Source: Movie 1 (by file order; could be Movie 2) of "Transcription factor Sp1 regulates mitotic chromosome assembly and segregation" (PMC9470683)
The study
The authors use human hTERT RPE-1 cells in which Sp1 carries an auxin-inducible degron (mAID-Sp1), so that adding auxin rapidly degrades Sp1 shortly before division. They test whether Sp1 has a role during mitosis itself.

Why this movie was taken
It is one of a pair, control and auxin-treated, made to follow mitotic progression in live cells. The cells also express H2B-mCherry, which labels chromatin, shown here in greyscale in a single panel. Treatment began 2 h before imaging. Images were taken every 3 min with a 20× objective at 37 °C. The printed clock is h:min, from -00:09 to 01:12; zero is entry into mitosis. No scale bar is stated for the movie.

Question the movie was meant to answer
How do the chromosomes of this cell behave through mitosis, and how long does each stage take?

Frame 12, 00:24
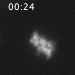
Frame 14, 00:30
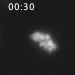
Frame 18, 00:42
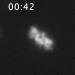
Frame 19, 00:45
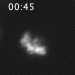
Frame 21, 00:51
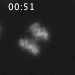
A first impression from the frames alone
The plate drifts slowly toward one pole for about 20 min, then snaps back the other way just before anaphase. Seen: from 00:18 to 00:39 the plate centre creeps toward the side where the farther-travelling sister set later goes, by roughly a third of a plate length (by-eye estimate). Between 00:42 and 00:48 it moves back by about the same distance or slightly more. At 00:51-00:54 the midpoint between the sister sets lies between these two extremes. The notes describe only the 00:45 jump. The earlier slow drift makes it look like the fast half of an asymmetric, sawtooth movement of the spindle along its own axis. Established: cortical dynein can rock a metaphase spindle along its pole-to-pole axis. Inference: anaphase began while the plate was at one extreme, which would explain the lopsided split without unequal chromosome pulling.

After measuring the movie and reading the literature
Chromosome plate creeps one way, then jumps back
In one untreated human cell (1 of 1 filmed) the lined-up chromosomes crept about 3 micrometres along the future division axis over 20 minutes, jumped about 4 micrometres back within one three-minute interval and split shortly afterwards; whether the division machinery moved inside the cell or the whole cell moved could not be seen.

The tests that would settle the cause could not be run: poles, cell edge and motors are unlabelled. What follows rests on one control cell (1 of 1) and one cycle.

The cell is the untreated control; Fig. 3a shows it as 0 h Auxin. I tracked the metaphase plate along the axis on which the sisters later part. From 00:18 to 00:39 it creeps 8.4 px (about 3.2 µm) toward the upper-right pole. It turns at 00:42, jumps 10.9 px (about 4.1 µm) back by 00:45 and sits at the opposite extreme at 00:48. The return, 13.9 px in all, is 1.6 times the creep. Thresholds and intensity checks agree.

The jump is not a field shift: that would have removed the left neighbour's glow, which stayed in place and brightened. The creep is less secure. The neighbour's glow climbed too, and subtracting it halves the creep and makes it uneven. That neighbour is motile, so this is a worst case. The plate also slid sideways by 8.8 px in the same period and the daughters kept sliding, so the whole cell may have been moving.

The sister sets are equal. Their midpoint moves from the plate's last position, -5.5 px, to +1.9 and then +3.5 px, between the extremes. Equal separation about a moving midpoint explains why one set travels 23 px and the other 6. Anaphase began somewhere between 00:48 and 00:51, so whether it began at the extreme is unknown.

The auxin movie does not repeat the sequence (0 of 1). Its metaphase steps are 2.6 px or less, though its plate rotates. After its sisters part, however, the whole figure jumps 8.4 px in one interval beside a still neighbour. Fast jumps of the dividing figure therefore occur in both cells, at different stages, and need not be tied to anaphase onset.

The best reading is a spindle shifting off-centre, swinging back past centre and re-centring (about 55%); movement of the whole cell is the main rival (about 30%). 'Sawtooth' describes one excursion, not a rhythm, and dynein is untested.

The nearest result is in HeLa cells, where displaced spindles are corrected along the elongation axis in anaphase (PMC6028548); frog epithelial spindles swing shortly before anaphase (PMC5839792). What remains is one RPE-1 example. The source paper shows the displaced plate in Fig. 3a without remark in the passages read, and its supplements do not address it. Many control cells with labelled poles and cell edge, imaged every 30 s, would decide.

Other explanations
1) Whole-cell movement or pushing by neighbours, about 30%. For: sideways drift of 8.8 px by 00:48 and 18.7 px by 01:12; the auxin cell's whole anaphase figure jumps 8.4 px with a still neighbour; neighbours are motile. Against: fast reversal almost exactly along the spindle axis and rapid partial return. Not excluded: cell outline could not be recovered.
2) Plate moving inside a fixed spindle, about 8%. For: human plates can be off-centre and re-centre (PMC4536468). Against: about 5 µm excursion, away from the final midpoint just before anaphase, opposite to that centring. Not excluded without poles.
3) Stage or crop drift. Rejected for the jump; may contribute up to half of the slow drift; about 5% that it explains all the slow phase.
4) Unequal chromosome pulling as the cause of lopsided travel, about 5%. Against: plate displaced before separation, midpoint translates. Without poles it is not formally excluded.
5) Focus or tilt change, about 2%. Against: stable intensity and plate length.

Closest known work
Nearest: PMC6028548 (opened by passages), HeLa Kif18b knockout. Same: spindles displaced in metaphase along oscillatory-like paths, and displacement corrected along the elongation axis in anaphase in knockout and control. Speeds: 0.19 µm/min (apparently control; the passage is cut) and 0.50 µm/min (knockout); the slow phase here is about 0.17. Differs: labelled spindle and membrane, HeLa; no single fast reversal in the passages read. It cites Kiyomitsu and Cheeseman 2013 for dynein-dependent anaphase centring (not opened). Left as new: only one RPE-1 example of slow drift then fast reversal within 3-6 min of visible anaphase.
PMC5839792 (opened by passages): summarises Larson and Bement 2017; frog epithelial spindles oscillate rapidly to and from the cortex, linked in time to anaphase onset. Differs: intact tissue; the slow phase is rotation.
PMC6599018 (opened by passages): control HeLa spindles move minimally; TYRO3 loss gives oscillation, GAK loss slow drift. Differs: perturbed; index largely angular.
PMC6037482 (opened by passages): induced cortical NuMA displaces spindles; they return when light stops.
PMC4536468 (opened by passages): plate re-centres within the spindle.
PMC12935310 (abstract only, not opened): RPE1 kinetochore atlas.

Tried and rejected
Neighbour as fixed reference: rejects a stage jump at 00:45 but cannot calibrate the slow drift, since it is a motile edge glow. Background haze as cell outline: failed, grey levels quantised (21, 27, 32) and halo follows the plate. Fixed-pattern noise for re-cropping: uninformative from frame 11 on. Unequal sister sets: rejected, equal area and intensity. My first report said the auxin movie had no comparable jump; extending the track into anaphase found one of 8.4 px. It also gave the neighbour's step there as 1.9 px or less; a different window gives up to 2.6 px during metaphase. Oscillation period: cannot be tested with one cycle.

